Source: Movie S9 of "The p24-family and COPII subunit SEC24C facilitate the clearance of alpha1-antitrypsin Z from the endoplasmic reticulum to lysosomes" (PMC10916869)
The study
The authors use cultured cells to study what happens to ATZ, the misfolding Z mutant of the secreted protein alpha-1-antitrypsin, after it is made in the endoplasmic reticulum (ER). They use live imaging, inhibitors and shRNA knockdown to test which proteins affect its handling.

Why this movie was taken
It is the non-targeting control (shControl) for films of cells with shRNA against TMP21 or TMED9. Normal rat kidney (NRK) cells stably express shControl and ATZ tagged with the fluorescent protein Venus (ATZ-VEN, green). They were preloaded with Alexa Fluor 568 dextran, which is taken up and ends up in lysosomes (magenta); overlap of green and magenta appears whitish. Cells were treated with bafilomycin A1, a vacuolar ATPase inhibitor used here so that material delivered to lysosomes can be seen. Single panel, spinning disk confocal, 60x objective. Printed clock 0 to 720 min; 25 frames, so about 30 min apart (inferred). No scale given for the movie.

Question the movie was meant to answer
In control cells, how do the amount and location of ATZ-VEN change over 12 h of bafilomycin A1, relative to the dextran-marked lysosomes?

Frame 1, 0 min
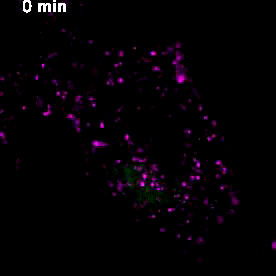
These NRK cells continually make ATZ, a secretory protein whose Z mutation makes it fold poorly in the ER. In other work, such proteins are retained, sent to the proteasome, or delivered to lysosomes, by autophagy of ER, by export through the Golgi with p24-family cargo receptors such as TMP21 and TMED9, or, for ATZ polymers, by direct fusion of ER subdomains or ER-derived vesicles with endolysosomes [PMC12578312]. These shControl cells should retain both receptors, so they show the baseline handling. Normally the vacuolar ATPase acidifies lysosomes and their hydrolases destroy what arrives. Bafilomycin A1 stops that pump, so delivered ATZ-VEN should persist. Venus is also dimmed by acid, so a later lysosomal signal could reflect rescued fluorescence as well as blocked degradation.

At the start, lysosomes are plentiful and dispersed as discrete dextran-filled puncta, with a denser group around the ATZ-VEN; some of the outlying ones may belong to neighbours that show no ATZ. The cell holds little detectable ATZ-VEN: a faint, diffuse patch in one region, probably perinuclear ER or Golgi, though no marker identifies it. Lysosomes within the patch carry little Venus above their surroundings, about a tenth of their dextran signal, much like those far away, so there is no sign of lysosomal store yet. Low ATZ-VEN fits efficient clearance, but weak expression or secretion would look the same, so the test is whether it now accumulates, and where.

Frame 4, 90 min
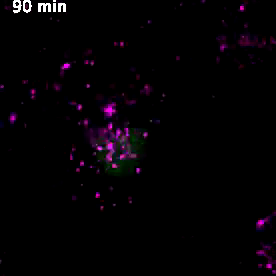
Ninety minutes into bafilomycin, the cell still holds ATZ-VEN mainly as a faint, diffuse juxtanuclear pool and has not clearly accumulated it: more of the pool is detectable, but its brightness has risen only slightly. A rounded space beside the patch, free of both signals and partly ringed by lysosomes early on, is probably the nucleus, which supports the perinuclear placement, though ER and Golgi remain indistinguishable. The pool has become rounder without shrinking, but the cell shifts and reshapes as neighbours' lysosomes enter view, so this need not mean export from the ER.

Lysosomes crowd into this pool, and several within it look pale or pinkish from 30 min onward. These could be the first lysosomes retaining Venus, but dextran puncta overlying diffuse ATZ-VEN would look the same, and lysosomes farther away remain essentially dextran-only. Proton pumping probably fails well within this time, so relief of acid quenching alone has revealed no large hidden lysosomal store; build-up probably depends on continued delivery. Lysosome number fluctuates with cell movement and focus, so it shows no clear trend.

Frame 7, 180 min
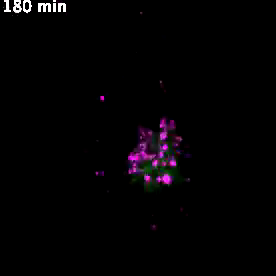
The cell's detectable ATZ-VEN has roughly doubled since 90 min, and nearly all visible lysosomes now gather around it. The ATZ rise comes between 90 and 120 min, when the diffuse pool becomes larger and about half again as bright; the total then stays near that level while the pool dims slightly. This may be slow retention once degradation is blocked. However, dextran in the same region rises at least as much, although preloaded dextran should not increase, so a change in focus or in how much of the cell lies in the plane explains part of it.

Most of the gathering comes between 120 and 150 min, when scattered outer puncta largely disappear and the remaining lysosomes form coarser, brighter clumps. Lysosomes may be moving inward on dynein, since in other cells bafilomycin reduces mTORC1 signalling [PMC7189491] and loss of that signalling favours perinuclear clustering. Cell retraction, neighbours migrating away or a focus change could also account for it, and clumps need not mean fusion or swelling.

Several lysosomes in the pool look pale pink, yet dextran dominates and overlap with diffuse ATZ-VEN remains possible, so lumenal delivery is not yet shown.

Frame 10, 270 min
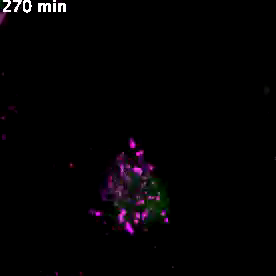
The cell is probably beginning to retain a little ATZ-VEN in or against lysosomes, but most of it remains in the faint, diffuse pool. By 270 min several small puncta within and beside that pool look whitish rather than dextran-dominated, which suggests more Venus relative to dextran. From 210 min on, lysosomes also carry about twice as much Venus above their immediate surroundings as at 90 min, which simple overlap with the pool explains poorly. Compression blurs colour at this size, so lumenal delivery is still not proven. The brightest lysosomes remain almost purely dextran, so any delivery is uneven, perhaps because only some have fused with ATZ-bearing carriers or autophagosomes.

The pool has spread into a broad area along one flank, partly free of lysosomes, without clearly brightening. That extent would suit ER better than a compact Golgi.

The cell also migrates and changes shape, and a few outlying lysosomes reappear at 210 and 240 min, but most stay grouped around the ATZ-VEN. The gathering seen at 180 min has therefore loosened without reversing. Since some scattered early lysosomes may have belonged to departing neighbours, this still does not establish stress-driven inward transport.

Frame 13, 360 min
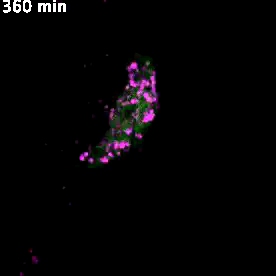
The cell now carries about twice as much ATZ-VEN as at 270 min and holds it through most of its body rather than mainly along one flank, a distribution that fits a cell-wide ER better than a compact Golgi. The diffuse signal extends from 300 min and by 360 min reaches both ends of the elongated, curved cell. Its pool is only modestly brighter, about 40%, so much of the increase is spread; synthesis may be outpacing clearance. However, the cell moves and narrows sharply after 330 min, and a thicker cell or better focus would brighten it too.

The lysosomes argue for that caution: their dextran also looks brighter and coarser from 330 min, although preloaded dextran should not increase. Crowding, fusion or focus could explain this.

Most lysosomes remain dextran-dominated, but the whitish shift suspected at 270 min has advanced a little, with Venus above the immediate surroundings now higher in lysosomes of similar dextran brightness. Six hours into bafilomycin, ATZ-VEN is still mainly outside the bright lysosomes. These occupy the cell's ends as well as its centre, weakening the idea of sustained inward clustering.

At 330 min the edge of a neighbour with stronger ATZ-VEN and pale lysosomes briefly enters view.

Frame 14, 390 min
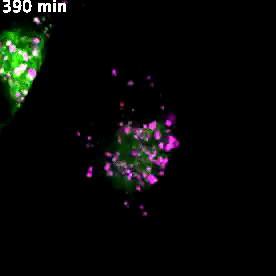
A neighbouring cell that has moved into view, probably the one whose edge appeared at 330 min, holds far more ATZ-VEN than the original cell, and much of it appears to be in lysosomes. Diffuse ATZ-VEN fills its cytoplasm, probably in the ER, and many of its dextran-marked lysosomes are whitish. Bright diffuse signal above or below could whiten them, but some whitish puncta lie at its dim edge or just beyond, which favours Venus in or against the lysosomes. A few stay dextran-rich, so loading is uneven. The cell arrived already bright, so its rise during bafilomycin was not seen; higher expression may explain much of the difference.

The original cell has changed from elongated to compact and shifted position, with outlying lysosomes visible again. It has nevertheless kept the ATZ-VEN it showed at 360 min, with a slightly brighter pool, so that increase was not only shape or focus. Its signal is still faint beside the neighbour's and most of its lysosomes remain dextran-dominated. The two cells show that this dim cell may not represent the population.

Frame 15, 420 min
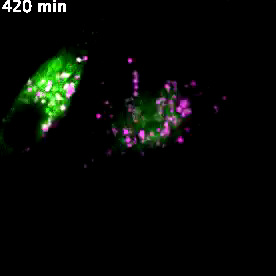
The brighter cell has crawled further into view, and it strengthens the case that its lysosomes hold ATZ-VEN. At its far tip, where the diffuse signal is almost absent, one white lysosome sits directly beside a dextran-dominated one. Overlying ER could hardly whiten one and spare its neighbour, so the two probably differ in how much ATZ they have received or retained, although Venus against the membrane cannot be excluded. Most of its other lysosomes are whitish too, with one large pinker cluster, but neither their loading nor the diffuse pool has clearly risen since 390 min.

Its ATZ-VEN lies mostly to one side of a large signal-free oval with a faint rim, probably the nucleus, which fits perinuclear ER.

The original cell has moved and spread again, still faint and dextran-dominated. Several of its lysosomes line up in a single file, possibly along a microtubule or in a thin process. The two cells thus still differ greatly under the same pump block, probably reflecting expression level.

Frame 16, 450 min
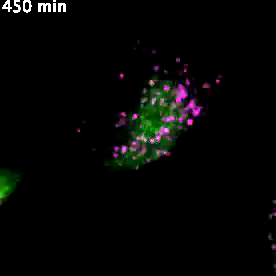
The original cell now shows clearly more diffuse ATZ-VEN than at 420 min, spread across most of its body: its pool is about 40% brighter. More small lysosomes look pale or whitish along the flank opposite its bright dextran cluster. This fits slow retention of ATZ as degradation stays blocked, with the cytoplasmic pool probably ER, and it builds on the smaller increase that has held since 360 min. However, the cell has moved and become more compact and elongated, and its dextran brightens too, though less, so thickness or focus probably contributes. Its brightest lysosomes remain dextran-dominated, so any loading is still uneven.

The single file of lysosomes has gone, so that alignment was transient.

The highly expressing neighbour has largely left view; a bright cell edge farther along the same side may be part of it, but its lysosomes can no longer be followed. At the opposite side, another cell's lysosomes appear, several of them pale with little diffuse ATZ-VEN around them. That hints at Venus in or against lysosomes without much overlying ER, though they are dim and cut off.

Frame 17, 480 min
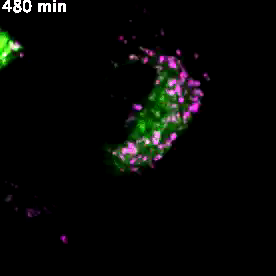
The original cell now holds more ATZ-VEN than at 450 min, and more of its lysosomes look pale, including several large, bright ones toward one end that are pink-white rather than purely dextran. The total is up by more than a third, but the pool itself is only slightly brighter and the cell's dextran has risen about as much, so most of this step probably comes from more of the cell lying in focus. The earlier rise has at least held, which supports slow retention of undegraded ATZ. The palest lysosomes lie mainly among the diffuse ATZ-VEN, while those along the outer convex edge remain dextran-dominated, so overlap with ER still competes with unequal delivery.

Within the diffuse pool, a few small spots are rich in ATZ-VEN with little dextran. They could be dense ER, Golgi, transport carriers, autophagosomes or lysosomes that received little dextran.

The cell now curves around a rounded, signal-free area whose far side carries sparse, dim puncta. This is probably the nucleus, with thin cytoplasm beyond it, so the ATZ-VEN is again largely juxtanuclear.

A very bright cell tip, perhaps the highly expressing neighbour returning, carries whitish lysosomes at its edge, consistent with its earlier pattern.

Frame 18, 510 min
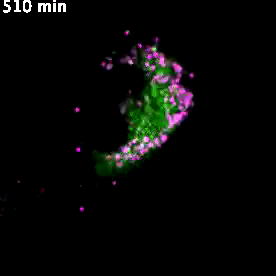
The original cell has held its ATZ-VEN rise through a third frame, and the diffuse pool now looks fuller and more continuous, so slow build-up is more credible than at 360 min, although the cell is still changing shape. The pool remains against the presumed nucleus and also extends as a dim, lysosome-poor sheet into one end of the cell, a spread that suits ER.

The lysosomes have partly sorted away from this pool, leaving its middle mostly clear and packing along the convex edge and toward both ends. Most ATZ-VEN is therefore still outside them. Many in the row toward the sheet-bearing end are whitish, while the large convex-edge clusters remain dextran-dominated. A few pale puncta around the far side of the nucleus have little diffuse ATZ-VEN around them, which favours Venus in or against lysosomes over simple ER overlap. The large clusters could be crowded or fused lysosomes.

The ATZ-rich spots of 480 min cannot be followed individually, and the bright neighbour has left view.

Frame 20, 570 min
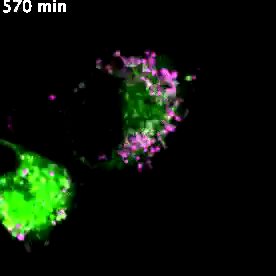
In the original cell the diffuse ATZ-VEN pool has dimmed by about a quarter since 510 min, while its lysosomes have gained Venus. By 570 min more than half carry Venus above their immediate surroundings equal to at least half their dextran signal, up from about 40%, and the gain also appears where little diffuse ATZ-VEN surrounds them. This favours continuing delivery over overlap with ER, with the pool perhaps being drained, though a thinner or refocused cell would also dim it. Large dextran clusters have loosened into smaller groups, which argues for crowding over fusion. A Venus-rich spot sits beside a dextran-rich one near the outer edge, possibly a carrier or unequally loaded lysosomes. At 540 min sparse puncta outlined the signal-free oval, strengthening its identification as the nucleus.

A strongly ATZ-VEN-loaded cell, possibly the earlier bright neighbour, shows its edge at 540 min and enters by 570 min, with most of its ATZ outside dextran-marked lysosomes, probably in ER. This pool is near saturation, which hides any ATZ-rich lysosomes within it. At its edge one cluster is whitish while a few others stay pinker, so loading is again uneven. It arrived already bright, so its accumulation was not seen.

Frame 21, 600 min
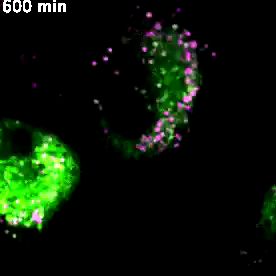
The strongly expressing cell now shows many whitish lysosomes within its ATZ-VEN pool, which was too bright and compact at 570 min to reveal them. The cell has spread and the pool is less uniform, so this is probably unmasking, not a burst of delivery. Diffuse ER signal could still whiten those inside, but two pale puncta just beyond the pool carry Venus with little ER around them, favouring ATZ in or against lysosomes. One large cluster stays pinker, so loading remains uneven.

The original cell has spread too, and its lysosomes have separated into discrete puncta, further favouring crowding over fusion. Its convex edge, dextran-dominated until 570 min, now mixes whitish and Venus-rich puncta with dextran-rich ones, and small pale or Venus-rich puncta also dot the pool toward the nucleus. Continued delivery would produce this, but separation of crowded lysosomes may also reveal some. The Venus-rich puncta may be recently loaded lysosomes, or carriers or autophagosomes with little dextran. Its diffuse pool has dimmed a little further, so the gain in puncta is not overlap with a brighter ER.

A third cell entering view has intermediate ATZ-VEN, supporting cell-to-cell variation in expression or clearance.

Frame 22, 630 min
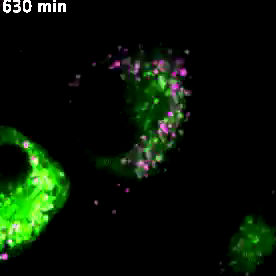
The original cell keeps ATZ-VEN in or against lysosomes along much of its convex edge, extending the mixture seen at 600 min: whitish and Venus-rich puncta sit there among the remaining dextran-rich ones. Meanwhile the diffuse pool, probably ER, has dimmed further, to roughly 60% of its 510 min brightness. More Venus in puncta with less in the pool fits ATZ moving from ER to lysosomes faster than the pool is refilled, but spreading and a changed focal plane would also dim the pool. The cell has moved again, so individual lysosomes cannot be matched. Part of this frame is blurred by compression, so the smallest colour differences are unreliable. The edge and the nuclear side are now similarly loaded, so the earlier sorting by cell side was not stable.

The strongly expressing cell now shows a clear, rounded nucleus with ATZ-VEN concentrated beside it, supporting perinuclear ER. In the thinner cytoplasm flanking the nucleus, lysosomes remain pinkish-white, whereas many spots in the bright pool are pale and Venus-rich, so loading or ER overlap varies locally.

The third cell, now largely in view, has moderate diffuse ATZ-VEN and ATZ-rich spots but little dextran, so those spots cannot be assigned to lysosomes.

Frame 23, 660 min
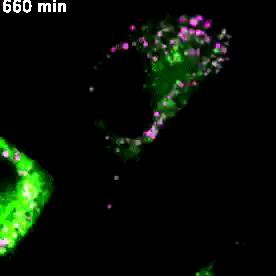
The original cell has extended a broad lobe away from its nucleus and carried many lysosomes into it, giving a clearer test of where its ATZ-VEN sits. Along one edge of this lobe, a group of small lysosomes is whitish although almost no diffuse ATZ-VEN surrounds them, which favours Venus in or against lysosomes over overlying ER. At the lobe's tip, a neighbouring group remains strongly dextran-dominated, so ATZ loading still differs between lysosomes of the same cell. The Venus-rich puncta seen along the convex edge at 630 min are now fewer, so that mixing was partly transient or focus-dependent. The diffuse pool, probably ER, stays beside the nucleus without clearly rising; one brighter, patchy part could be denser ER, Golgi or clustered carriers.

The strongly expressing cell keeps its pattern: pinkish-white lysosomes beside the nucleus and whiter ones within the bright pool. This suggests no further large build-up over this half hour. The third cell has almost left view.

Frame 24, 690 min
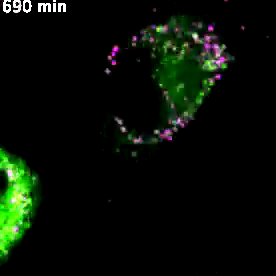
The original cell again shows many small ATZ-VEN-rich puncta, now in a row along its convex edge and in a cluster at the lobe's tip, directly against dextran-rich lysosomes. Their return after thinning out at 660 min suggests a lasting population that moves or leaves focus. They could be lysosomes that hold much ATZ but took up little dextran, or carriers or autophagosomes not yet fused with dextran-filled lysosomes. Whitish and dextran-dominated lysosomes still sit side by side, so loading remains uneven after 11.5 h.

The diffuse pool, probably ER, stays smooth, lysosome-poor and no brighter. Its bright patch of 660 min has faded into scattered specks, so that patch was not a stable Golgi-like structure in this plane. Late retention therefore appears more in puncta than as ER build-up.

The strongly expressing cell is moving out of view. Its pool remains bright, with whitish lysosomes and a pinker one beside the nucleus. A pale punctum in its dim margin again favours Venus in or against lysosomes.

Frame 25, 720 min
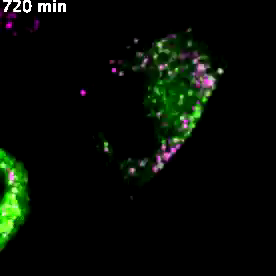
By 12 h, the original cell retains ATZ-VEN in many puncta as well as in its diffuse, probably ER, pool. The Venus-rich row along the convex edge persists and looks coarser and brighter, directly against dextran-rich lysosomes. Its presence in consecutive frames supports a lasting population, either dextran-poor lysosomes or carriers and autophagosomes awaiting fusion. The lobe-tip cluster has turned from Venus-rich to pink-white, which could reflect fusion, mixing or focus. The pool is more speckled but not clearly brighter. Pale puncta now ring a small dark space in the lobe, possibly a vacuole.

A newly entering cell has dextran-filled lysosomes and almost no visible ATZ-VEN, so its lysosomes stay purely dextran. Pump block therefore does not by itself whiten dextran lysosomes, although this cell is dim and cut off. The strongly expressing cell keeps its bright pool and whitish lysosomes.

Overall, lysosomes of the original cell went from almost no Venus above their surroundings to about ten times that small starting value, rising gradually over the film, while the diffuse pool peaked at 510 min and then fell. This fits continuing lysosomal delivery, but does not distinguish autophagy, direct fusion of ER-derived vesicles and Golgi export.

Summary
NRK cells make the misfolded ATZ continually and hold it in a diffuse, probably ER, pool, while some reaches dextran-filled lysosomes. Bafilomycin blocks acidification, so delivered ATZ-VEN should persist, helped by relief of Venus quenching by acid. At 0 min the followed cell has little ATZ-VEN, and its lysosomes carry almost none. Its total roughly doubles between 90 and 120 min, levels off to 270 min and doubles again by 360 min, although focus and shape contribute. The pool rises most from 420 to 510 min, then falls to about 60% of its peak by 630 min and stays there. Lysosomal Venus does not follow that fall: above the immediate surroundings it climbs gradually from about 210 min to 720 min. From 600 min whitish and Venus-rich puncta also fill the formerly dextran-dominated convex edge. Lysosomes regroup repeatedly as the cell migrates, with no lasting inward clustering. Other cells differ greatly: a strongly expressing one, glimpsed at 330 min and clear at 390 min, has a bright pool and many ATZ-bearing lysosomes, whereas a cell entering at 720 min has almost no ATZ-VEN.

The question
Largely answered for one cell. ATZ-VEN increases from a faint diffuse patch (0 min) to a pool that peaks at 510 min, then shifts toward puncta in or against dextran-marked lysosomes (570 to 720 min). Among lysosomes of similar dextran brightness, Venus above the surroundings rises about three- to fourfold by 210 to 330 min and about tenfold by 720 min, from a start near detection. Lysosomes with little diffuse ATZ-VEN around them show the same trend, so ER overlap cannot explain it all. Loading is uneven, and much ATZ-VEN stays outside lysosomes. The gradual rise argues against immediate dequenching alone, but the movie cannot prove lumenal delivery, separate blocked degradation from dequenching of later arrivals, or identify the route. In the companion knockdown films, measured the same way, lysosomal Venus levels off after about 360 min at less than half this cell's final value (shTMP21) or stays near its starting level (shTMED9), while diffuse ATZ-VEN becomes prominent. That fits a need for both proteins, but it is one cell each, display scaling may differ, and no untreated shControl film was compared.

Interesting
ATZ-VEN-rich, dextran-poor puncta sit directly against dextran-rich lysosomes (600, 690, 720 min). They could be carriers or autophagosomes not yet fused, since bafilomycin blocks autophagosome-lysosome fusion in fly cells, apparently through a calcium pump and not through pH [PMC4428688], or lysosomes that took up little dextran. I am fairly sure they exist, but not what they are. LC3, LAMP1 and Golgi markers with faster imaging would distinguish these.

The pool falls after 510 min while lysosomal Venus keeps rising (570, 630, 720 min). ATZ may be leaving the ER faster than it is replaced, or the spreading cell may simply be thinner in the plane. I am confident in the two trends, less in their link. A pulse of photoactivatable ATZ with an ER marker would test transfer.

Neighbouring lysosomes in one cell differ strongly in ATZ-VEN relative to dextran (420, 660, 720 min). This may reflect selective fusion or separate lysosome subsets. I am fairly confident in the difference, less in the cause. Tracking individual lysosomes while measuring ATZ content and pH would test it.

The strongly expressing cell keeps most ATZ-VEN in its ER-like pool (600, 720 min). Lysosomal export could saturate at high expression, but bafilomycin, focus or overexposure could contribute, so this is a guess. Inducible expression at graded levels, with an ER marker and lysosomal fraction measured per cell, would test it.

